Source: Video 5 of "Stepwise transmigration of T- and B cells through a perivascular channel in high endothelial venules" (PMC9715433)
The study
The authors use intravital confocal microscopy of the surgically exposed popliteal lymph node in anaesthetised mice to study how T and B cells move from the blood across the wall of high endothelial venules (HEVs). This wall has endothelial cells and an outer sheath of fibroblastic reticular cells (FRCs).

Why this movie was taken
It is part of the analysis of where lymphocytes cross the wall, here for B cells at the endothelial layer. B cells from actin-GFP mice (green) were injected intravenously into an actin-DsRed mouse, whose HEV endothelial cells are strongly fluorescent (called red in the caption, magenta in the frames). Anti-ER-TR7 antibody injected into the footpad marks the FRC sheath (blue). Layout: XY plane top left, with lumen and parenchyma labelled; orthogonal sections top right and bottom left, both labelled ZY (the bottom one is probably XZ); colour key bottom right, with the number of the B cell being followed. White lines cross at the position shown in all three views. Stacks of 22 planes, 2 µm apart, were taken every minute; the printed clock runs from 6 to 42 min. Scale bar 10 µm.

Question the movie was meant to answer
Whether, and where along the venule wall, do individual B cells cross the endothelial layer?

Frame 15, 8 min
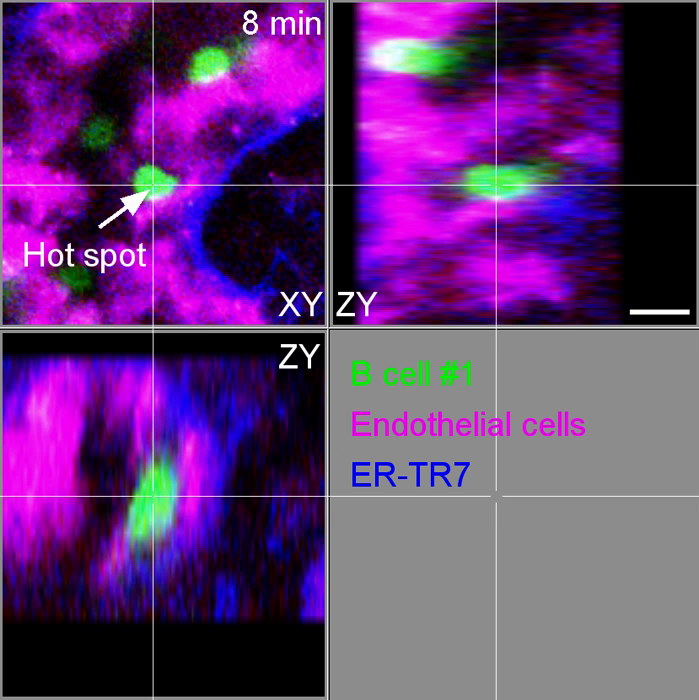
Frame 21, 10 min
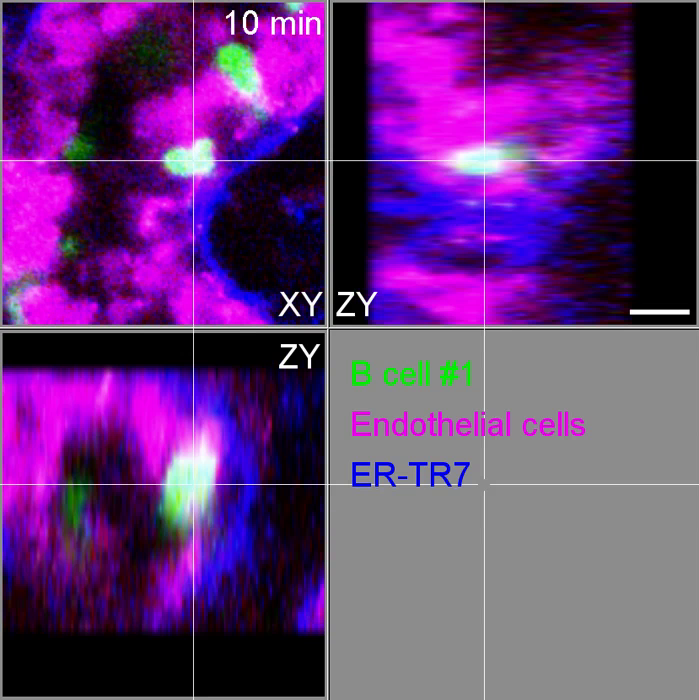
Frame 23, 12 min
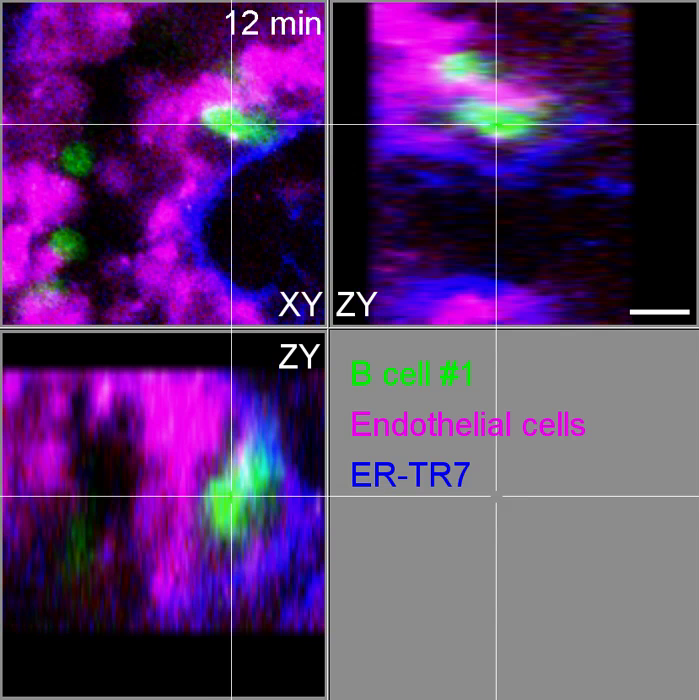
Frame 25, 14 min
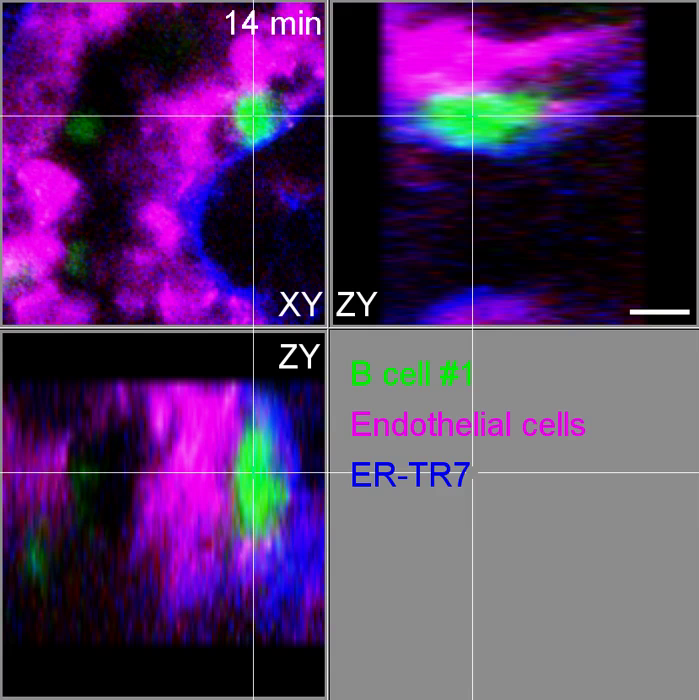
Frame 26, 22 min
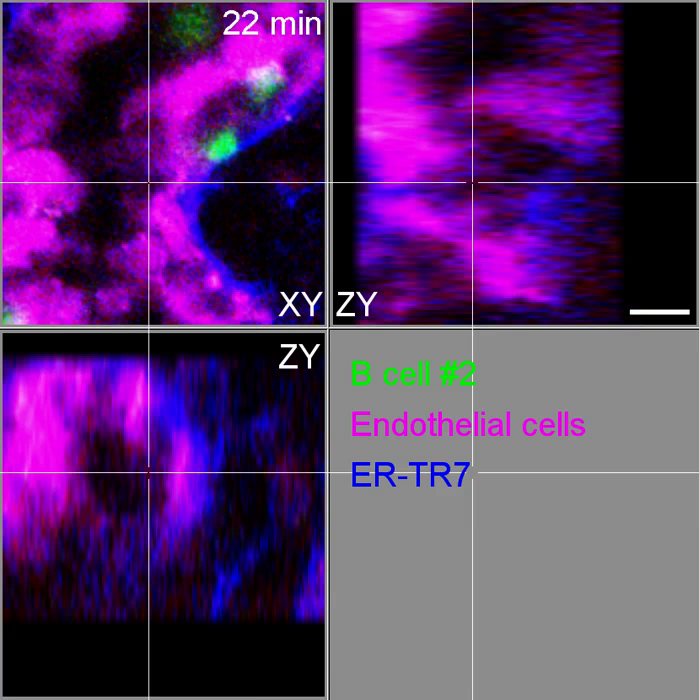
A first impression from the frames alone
A second B cell enters elsewhere yet seems to end in the same pocket as #1. Seen: at 8-10 min another bright B cell goes from round to tapered with DsRed overlap, about 23 µm from #1 at 8 min. By 12-14 min the two signals lie together and become one enlarged GFP body against ER-TR7. Inference: convergence may occur beneath the endothelium, so the shared feature could be a collecting pocket or sheath exit that gathers cells from several entry points. This also shows the labelled hot spot was not the only place of endothelial overlap. Identity through the merger is not certain.

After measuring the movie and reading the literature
Two B cells meet beneath the vessel lining
In one case, a second B cell seen in the vessel wall about 23 µm from the marked entry point came to lie next to the followed cell against the outer sheath, but its own entry was not seen complete and no collecting pocket or shared exit is shown.

What could not be tested comes first. The file has no continuous 3D tracks, no two-colour identity and no minutes 15-21; a chance model for meetings was not run; and none of the three followed cells is seen to leave through the sheath.

A lymphocyte entering a lymph node crosses the endothelium of a high endothelial venule, crawls in a narrow channel, then crosses an outer sheath of reticular cells. The question is whether an unmarked cell entering elsewhere ends in the same place as followed cell #1, and whether that place is a collecting pocket.

One pair is seen, over seven time points. At 8 min the second cell is 24 µm from #1; by 10-11 min it stretches through the red endothelial band towards ER-TR7, with red overlap above that of free luminal cells. It appears suddenly, faint green lies nearby at 7-8 min, and the displayed plane follows #1's depth. Separate entry is therefore inferred, not seen.

At 12 min two lobes are resolved; at 13-14 min there is one enlarged body against ER-TR7, about twice #1's size at 8-11 min. Size is weak evidence: the measure varies nearly threefold in single cells, misses one visible doublet and failed in one frame. A small patch left at 13 min may be a tail or a third cell. The lobes seen approaching are the better evidence, and two or more cells side by side is the best reading.

The pocket is untested. All three followed cells meet another cell within about 6 µm in XY, but all three crawl along that wall, where meetings are expected. At 22 min two bodies lie 14 µm apart, identity unknown. Of four other movies, one (V6) shows a similar pair and none shows traced convergence.

The paper prints the 8-12 min frames in Fig 3C without comment on the second cell. It maps many entry sites besides hot spots and finds T-cell exits confined to fewer sites than entries, with no significant difference for B cells. The nearest paper opened, PMC6581778, already describes pockets beyond the HEV endothelium that often hold several lymphocytes.

What is left as new is small: one B-cell pair, apparently from places about 23 µm apart, meeting against the sheath. It is a plausible new example of known channel crawling and pocket occupancy. A fixed collecting stretch remains possible but is not shown.

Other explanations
1. HEV pocket holding several cells. For: 3 of 3 followed cells meet another cell within about 6 µm in XY; pockets with several lymphocytes are published (PMC6581778). Against: no chamber boundary visible; bodies apart at 22 min. About 20%.
2. Funnel to a sheath-exit hot spot. For: the paper finds fewer exit than entry sites for T cells. Against: 0 of 3 exits seen here; B-cell comparison not significant (P = 0.224 and 0.171). About 15%; may coexist with 1.
3. Overlap from poor axial resolution, cells at different depths. For: lobes about 7 µm apart in Z at 12 min. Against: one contiguous enlarged body in all three views at 13-14 min. About 10%.
4. The body is one enlarged or brighter cell. For: the size proxy varies nearly threefold in single cells; green is saturated. Against: two approaching lobes seen at 12 min. About 10%.
5. The second cell entered at another depth or earlier, and only came into the displayed plane. For: it appears suddenly; faint green nearby at 7-8 min; the plane follows #1. About 40%.
6. Three cells, the faint patch being the third. For: patches at 8 and 13 min. Not resolvable. About 20%.
The rivals answer different questions and do not sum to one.

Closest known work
Nearest: PMC6581778 (opened, passages). Intravital LifeAct-GFP lymphocytes in lymph node HEVs; after crossing the endothelium some enter pockets for many minutes, often with several cells. Same: several lymphocytes together beyond the endothelium. Differs: the passages read have no ER-TR7 sheath label and do not trace cells from separate entry points. Left as new: one B-cell pair, apparently from two places about 23 µm apart, meeting against ER-TR7.
PMC9715433 (source, opened): fewer exits than entries for T cells, which implies funnelling; no pair traced in passages read.
PMC8416033 (review, opened, passages): HEV pockets temporarily retain lymphocytes; function obscure.
PMC9672103 (abstract opening only, not opened): abluminal neutrophil movement towards mast cells creates extravasation hot spots in inflamed venules; related idea, different cell and tissue.
Park et al, B cells flattened along the abluminal side of HEVs: known only through the source paper; a search did not return it.

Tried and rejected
V6 as the same vessel, so that its exit could be #1's exit: template match at most 0.77-0.79 against 0.75-0.93 between planes within V5, with the template partly in padding. The ranges overlap, so this did not exclude it; side-by-side frames at equal clock minutes showed no matching cells. Left unproven and not used. Size proxy as a one-or-two-cell test: one visible doublet found, one missed, one frame failed; weak support only. GFP bleed-through as the DsRed overlap: rejected from luminal cells. Shallow bright cell as the second cell: rejected, both present at 8 min at different x.

